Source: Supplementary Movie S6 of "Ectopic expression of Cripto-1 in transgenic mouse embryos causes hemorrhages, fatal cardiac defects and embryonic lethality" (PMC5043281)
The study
The authors made mice (RCLG) carrying a human Cripto-1 transgene and luciferase that stay off until Cre recombinase removes a floxed red fluorescent protein and stop cassette. They use these mice to ask what Cripto-1 expression does during embryonic development, including in the heart.

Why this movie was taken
It belongs to the experiment in which Cripto-1 is switched on later in development, using tamoxifen-inducible Cre (hUb-CreERT2). Pregnant females received a single tamoxifen injection at 8.5 days postcoitum. Two hearts removed from E13.5 embryos are filmed side by side in vitro: control on the left (given as RCLG for this cross in a related figure), mutant (RCLG/hUb-CreERT2) on the right. The supplement calls it DIC video microscopy; the text describes time-lapse video on a Nikon AZ-100. No fluorescent marker or stain is described for this movie. Frame interval, duration and scale are not stated, and no clock or scale bar is visible in the two frames seen.

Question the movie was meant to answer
What movement, if any, does each isolated heart show, and how do the control and mutant hearts compare?

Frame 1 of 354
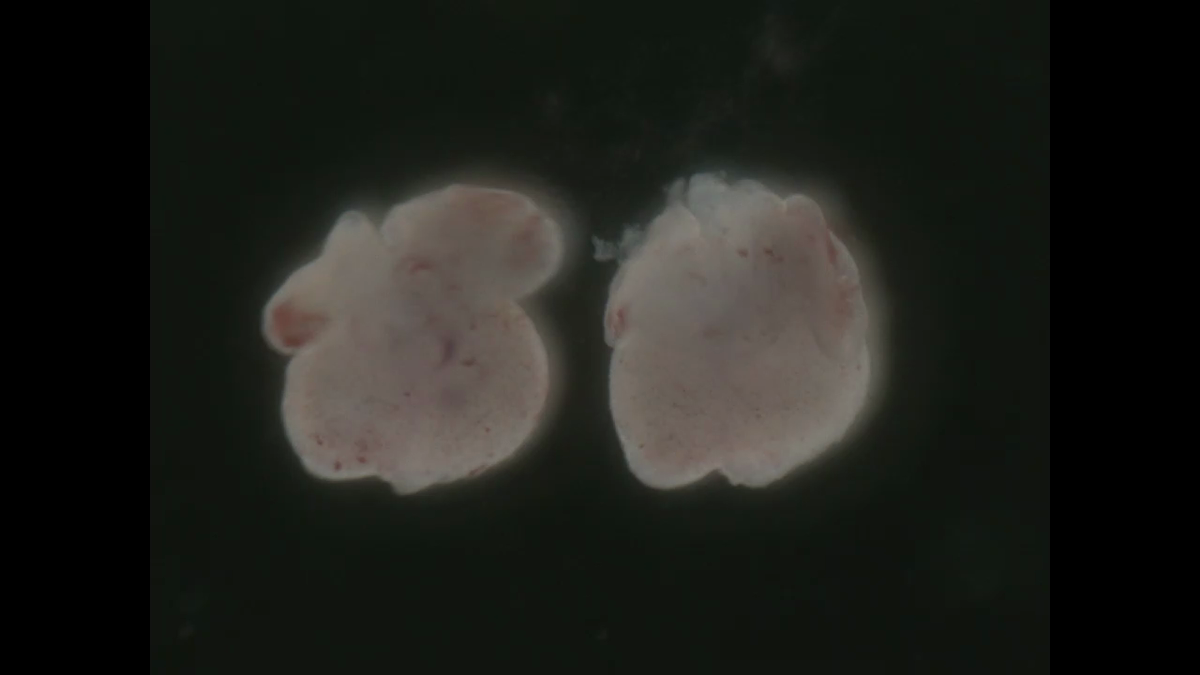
These are two isolated E13.5 mouse hearts, each a muscular pump with thin-walled atria above two ventricles that are nearly or fully partitioned by this age. In the embryonic heart, pacemaker cells near the venous inlet depolarise spontaneously, and gap junctions pass the action potential through the atria. After a delay at the atrioventricular canal it reaches the ventricles, where calcium release drives shortening. Because this rhythm is intrinsic, a healthy heart can keep beating without nerves or circulation.

The mutant tests whether Cripto-1, a membrane-anchored Nodal co-receptor, disturbs that system when Cre removes the stop cassette after tamoxifen at 8.5 dpc, once the heart tube has begun forming. The control should keep the cassette and leave the transgene silent.

The control's atrial appendages flare out on either side above rounded ventricles, and haemoglobin shows blood retained in one appendage. Small blood-filled spots near the apex are probably subepicardial blood islands or the early coronary plexus; in other mouse hearts of 11.5–14 dpc, blood islands lie along the interventricular grooves and near the apical notch (PMC4298664). The mutant also has a ventricular mass with an apical notch, probably the interventricular groove, but its atria are less distinct and lie close against the ventricles, with ragged tissue at the base. Orientation, dissection or collapse could explain this as well as altered development. One frame cannot show whether either heart is beating.

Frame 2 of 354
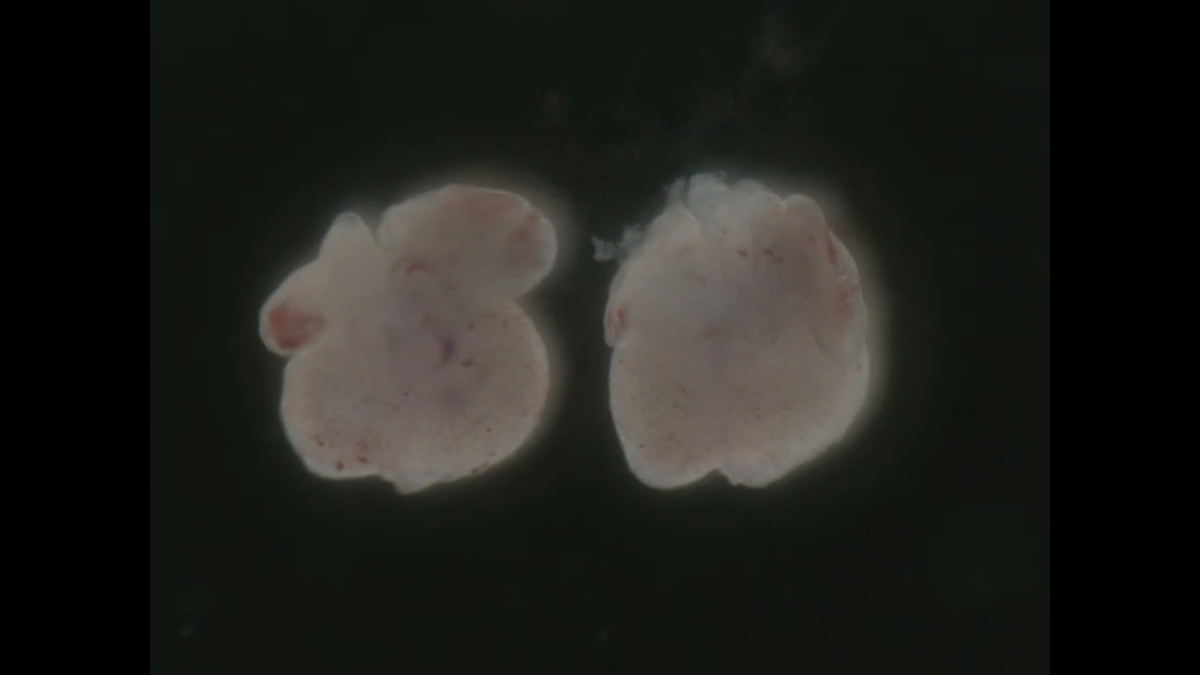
The control heart is moving under its own muscle, probably partway through a beat. Both atrial appendages swing the same way, so the blood-filled one shifts outward while the larger one on the opposite side draws in toward the midline. The ventricular wall below the blood-filled appendage bulges out slightly, while the blood spots near the apex edge the other way and the opposite ventricular wall hardly moves. Drift would carry all these parts together, and the mutant beside it stays put, so the control is deforming. Probably calcium-triggered shortening in some of the myocardium is pulling on the chambers coupled to it. With no flow load or body attachments, the whole organ can twist as it contracts or relaxes, so I can't yet tell atrial from ventricular systole.

The mutant shows no detectable movement. It may simply be between beats, so one interval cannot show that its pacemaker, conduction or contraction has failed.

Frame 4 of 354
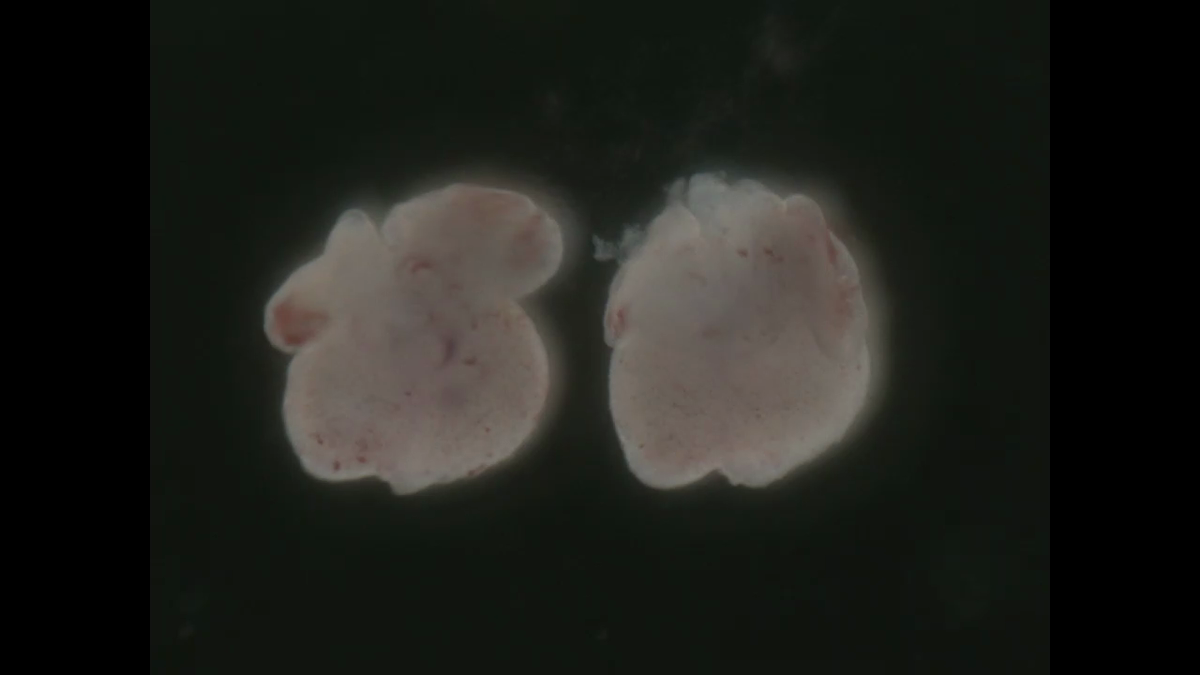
The control heart has reversed its motion, which supports a contraction-relaxation cycle over a one-way drift. Its larger atrial appendage now swings outward as the blood-filled one draws back toward the midline. The ventricular wall beneath the blood-filled appendage pulls in, while the blood spots near the apex move the opposite way, toward that wall. The opposite ventricular margin stays almost fixed.

The opposed motion of base and apex suggests that the organ is rocking, but the indented wall also points to some local deformation. Either relaxing myocardium is recoiling as calcium returns to the sarcoplasmic reticulum and leaves the cell, or a ventricular contraction is following the earlier movement. The change is steady, without a sharp onset to separate these. The blood pool keeps much the same size, so I see no clear emptying of that appendage.

The mutant remains still through both phases of the control's movement. That is still too short a stretch to exclude a slow or intermittent rhythm.

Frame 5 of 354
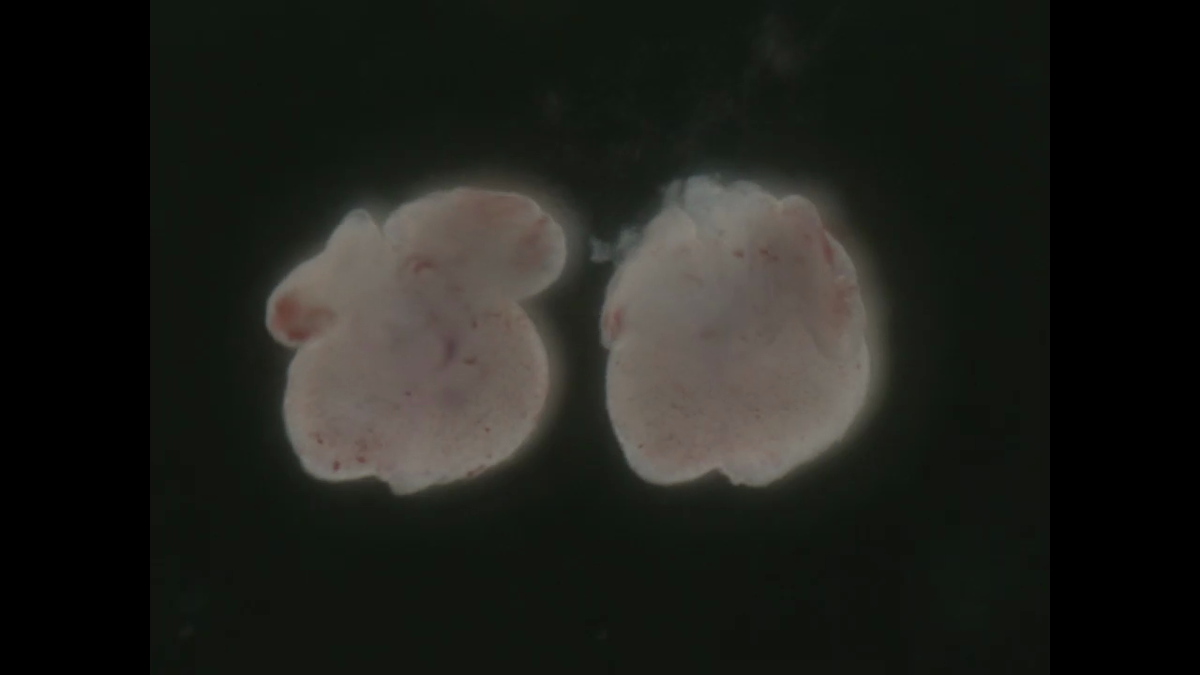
The mutant heart now moves for the first time, so its muscle probably can contract, and its earlier stillness looks like a pause between beats. Its base and the small blood-marked appendage shift toward the control, and the ventricular wall below bulges the same way. The tissue on the far side of the base is drawn in as well, while the opposite ventricular margin and apical notch hardly move. The apical lobe on the bulging side rises as the base dips. Simple drift or tilting would not readily bring these ends together, so that ventricle may be shortening along its length and widening at the side. It could also be relaxing after a beat missed between frames, or being pulled by neighbouring muscle.

In the control, the ventricles and apical blood spots are almost at rest, yet the blood-filled appendage lifts sharply and the larger one swings further outward and slightly down. Recoil should slow as it ends, but this movement speeds up just as the ventricles settle, so it is more likely the atria beginning to contract than the tail of the previous beat. The two hearts are out of step, as expected of independent pacemakers, but their rates and strength cannot yet be compared.

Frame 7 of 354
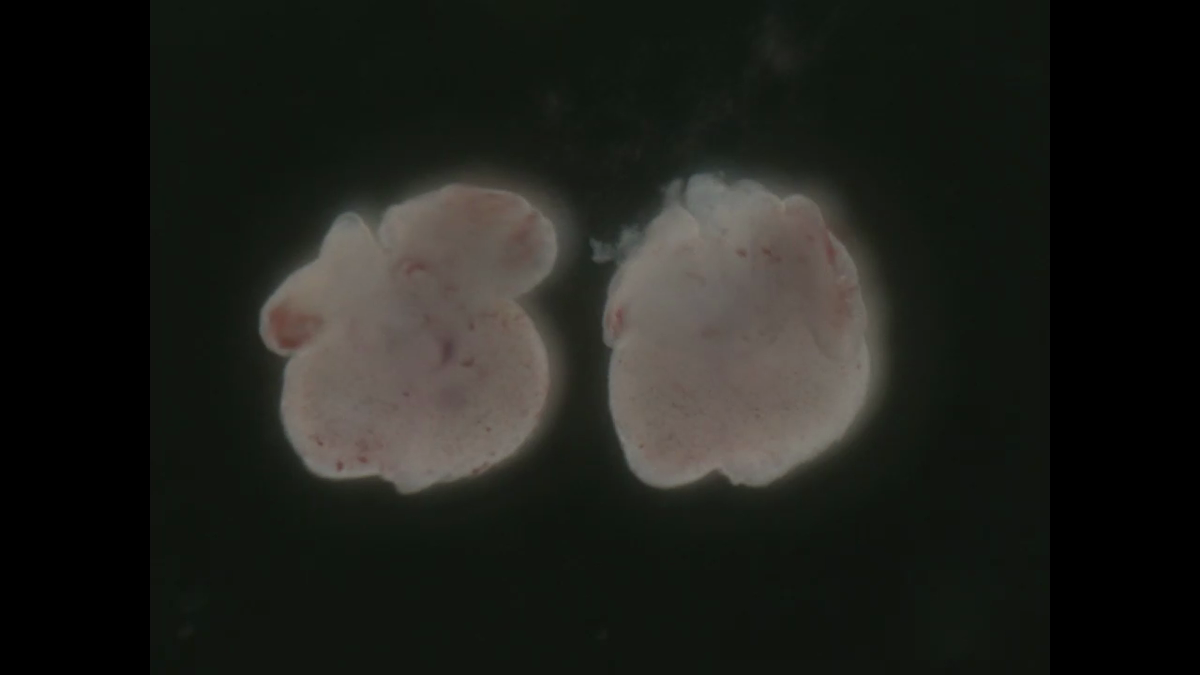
The control heart begins what is probably its second ventricular beat, repeating the posture change seen at frame 2. Both appendages swing in one quick step: the blood-filled one moves outward and down, and the larger one draws toward the midline. The ventricular wall beneath the blood-filled appendage bulges in the same frame, while the apical blood spots shift the opposite way, so the ventricles are probably pulling the appendages with them. The appendages' separate movement at frame 5 came two frames earlier, with the ventricles still. That order fits atrial contraction, a delay at the atrioventricular canal, then ventricular contraction. The abrupt start, against the slower return at frames 3 to 4, fits synchronous calcium-triggered shortening followed by slower relaxation, and it favours recoil as the explanation for frame 4.

The mutant heart reverses its frame 5 movement: the base rises, the bulged ventricular wall draws back and the apical lobe descends. Probably its myocardium is relaxing after a contraction, so this heart appears to beat too. Its base travels less than the control's appendages, but its ventricular wall and apical lobe moved about as far as the control's ventricular wall and apex. Nothing yet suggests a weaker ventricular contraction.

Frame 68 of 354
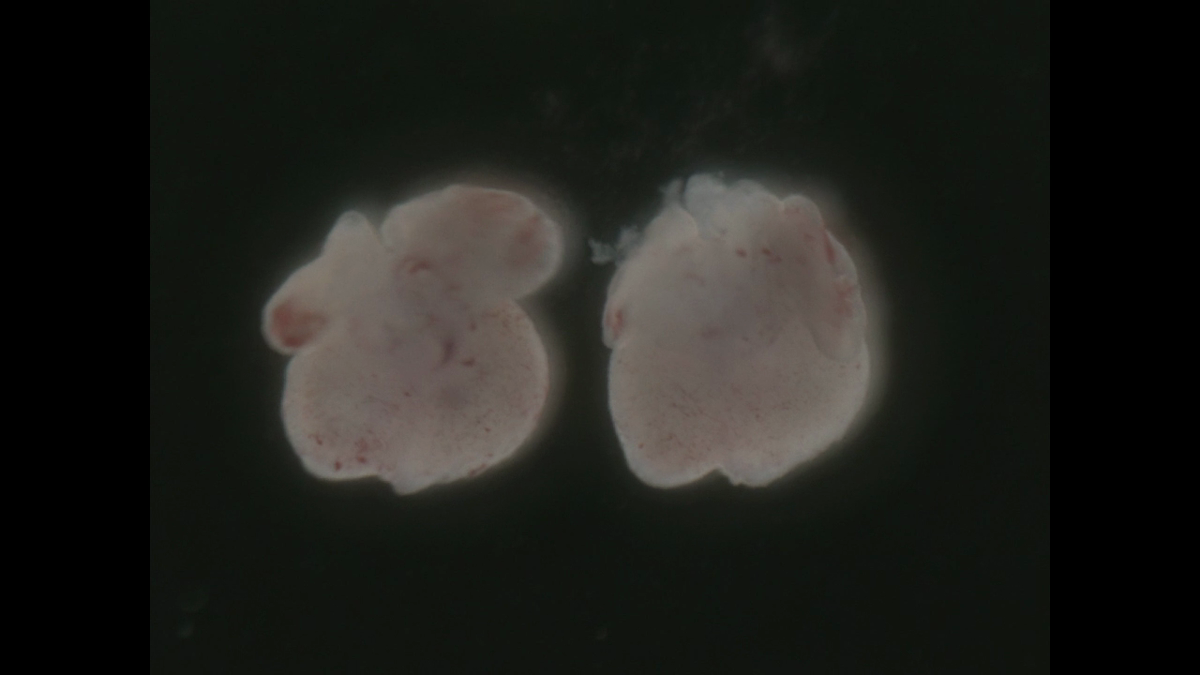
The control heart keeps an atrial rhythm but its ventricles skip beats, so excitation is intermittently failing between atria and ventricles. In each complete cycle the appendages lift first, with the ventricles still, and the ventricular stroke follows about two frames later. After the strokes at frames 7, 28 and 53, however, the appendages lift on schedule at 10, 31 and 56 with no stroke behind them, and the ventricles stay relaxed until the next atrial lift is conducted. The resulting gaps last about ten frames instead of five or six. This resembles second-degree atrioventricular block, in which beats come in groups separated by pauses (PMC11604727). The ventricles make nine strokes in this stretch. The apparent burst at 44 to 53 cuts relaxation short and brings the mutant's beats closer together too, so a few frames are probably missing there. By frame 68 the next conducted stroke is rising.

The mutant contracts five times, near frames 20, 34, 45, 54 and 67, each time with the base, small appendage, ventricular wall and apical lobe moving together, and is already returning by 68. Its beat at 34 falls inside a control pause, which supports its own pacemaker. It beats only about half as often as the control ventricles, and shows no separate atrial lift.

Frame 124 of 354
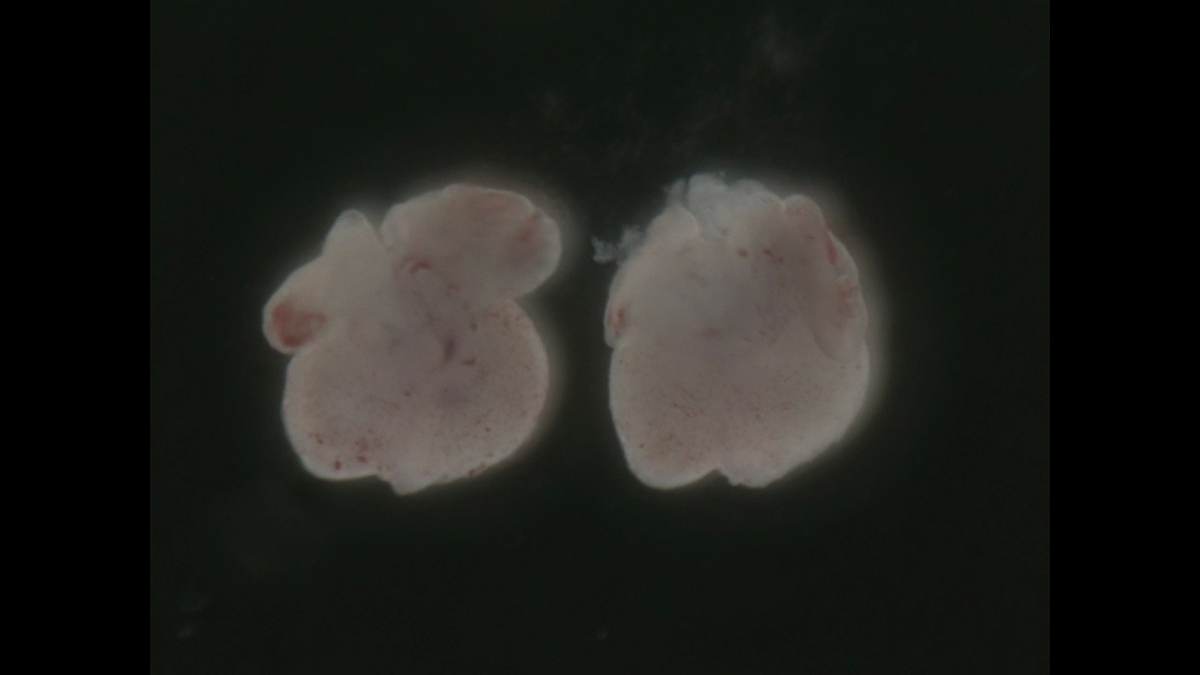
The control's pacemaker still drives its atria regularly, but conduction to the ventricles keeps failing at intervals. The ventricles make nine strokes here, in groups, with pauses after frames 74 and 95. In each pause the appendages lift alone, at 77 and 98, and the next lift is conducted. The last cycle shows the normal order: the appendages recover from 118 to 119, lift at 120 while the ventricles rest, and are carried into the fast ventricular stroke at 122 to 123, returning by 124. Atrial lifts come about every 5.3 frames, with no clear change yet, so the pacemaker itself is not pausing. The atrioventricular junction is the likelier weak point.

The mutant contracts four times, near 79, 93, 106 and 120, at intervals of 12 to 14 frames, so its beat is less than half as frequent as the control's atrial rhythm. It begins at varied points in the control's cycle, including within the pause after 74 and on the stroke at 106. It stays still through other control strokes, such as 111, 117 and 123. Fluid pushed by the control therefore does not explain its movement. Its ventricular wall moves about as far as before, so membrane excitability and the ATP supply for contraction and calcium removal appear to be holding up in both hearts.

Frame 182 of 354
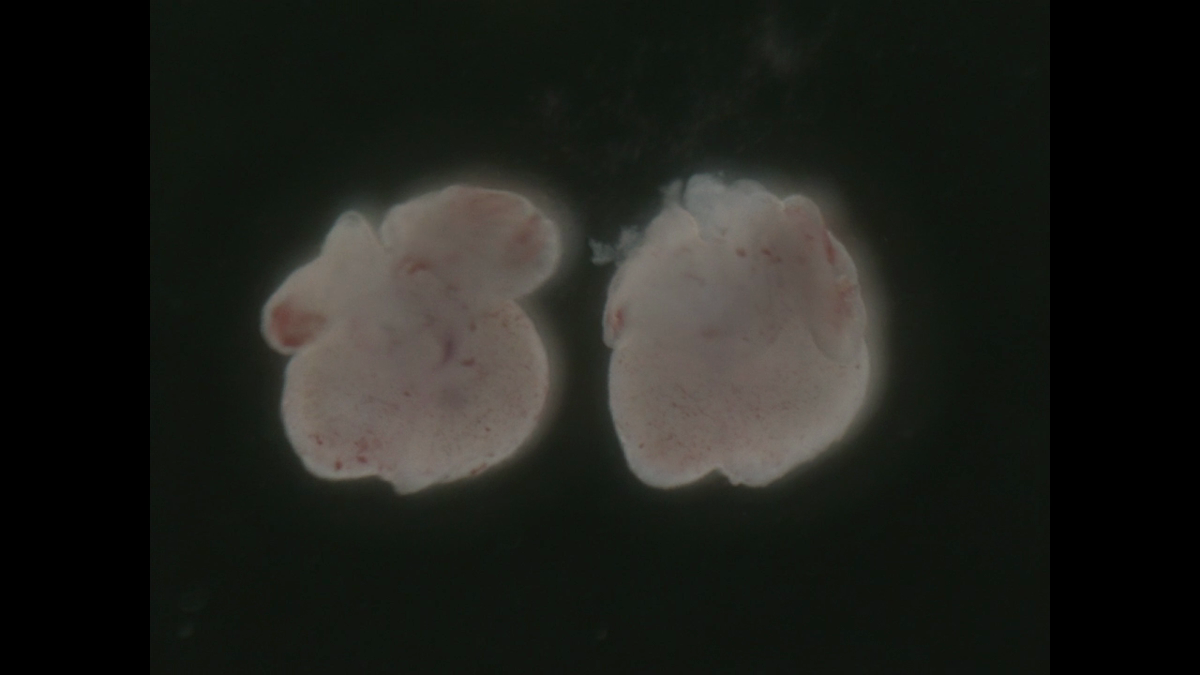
The control heart moves from dropped beats to steady one-to-one conduction. Its last skipped ventricular beat follows the stroke at frame 128, when the appendages lift alone at 131. From the stroke at 138 to that at 177, every atrial lift is followed by a ventricular stroke, eight in a row. Meanwhile the atrial interval lengthens from about 5.3 to about 5.8 frames. A slower pacemaker gives the atrioventricular canal longer to recover between impulses, so slight slowing, perhaps from cooling, may be what restores conduction. Each stroke is still abrupt and recovers gradually, as at 177 to 179; the atrial lift at 180 to 181 then leads into the next stroke by 182. Excursion, outlines and retained blood are essentially unchanged, so neither heart shows progressive loss of contraction, swelling or emptying.

The mutant contracts five times, near 132, 141, 154, 168 and 180, and is returning by 182. Its intervals vary from 9 to 14 frames and its delay after the control's last stroke from two to five, so the two hearts are neither rate-matched nor locked together. Its beat at 132 comes while the control ventricles are paused. Its base and ventricular wall move no less than in earlier beats.

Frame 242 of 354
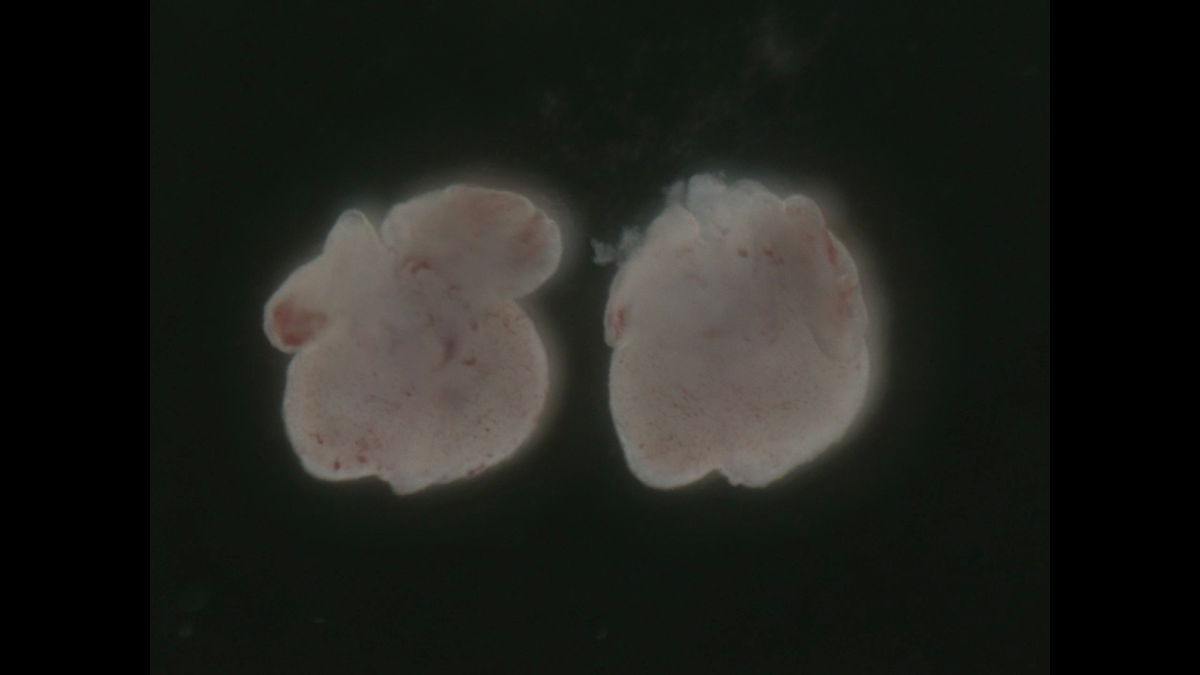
The control heart keeps one-to-one atrial and ventricular beating through most of this stretch, then becomes slightly irregular. Its ventricles make ten strokes. After the stroke at frame 219 the blood-filled appendage lifts again at 220, while the ventricles are still relaxing, and no stroke follows until after the next lift at 225. A smaller early lift at 229 also fails to conduct. These come sooner than the regular atrial rhythm, so they may be premature or echo beats that meet refractory tissue in the conduction path or ventricles. In the last cycle the appendages lift at 238, the ventricles contract at 240 and hold into 241, and relaxation is under way by 242. Late strokes are about six to eight frames apart, against five or six before, so the ventricular rhythm has slowed. The blood pool and apical spots persist, so these contractions are not visibly flushing blood out of the isolated organ.

The mutant contracts four times, near 193, 206, 219 and 232 to 233, at a steady 13 frames, and rests from about 237 through 242. The beats at 206 and 219 coincide with control strokes while the one at 232 comes on an atrial lift, so the timing still drifts as two independent rhythms would. Its ventricular excursion matches that of the control.

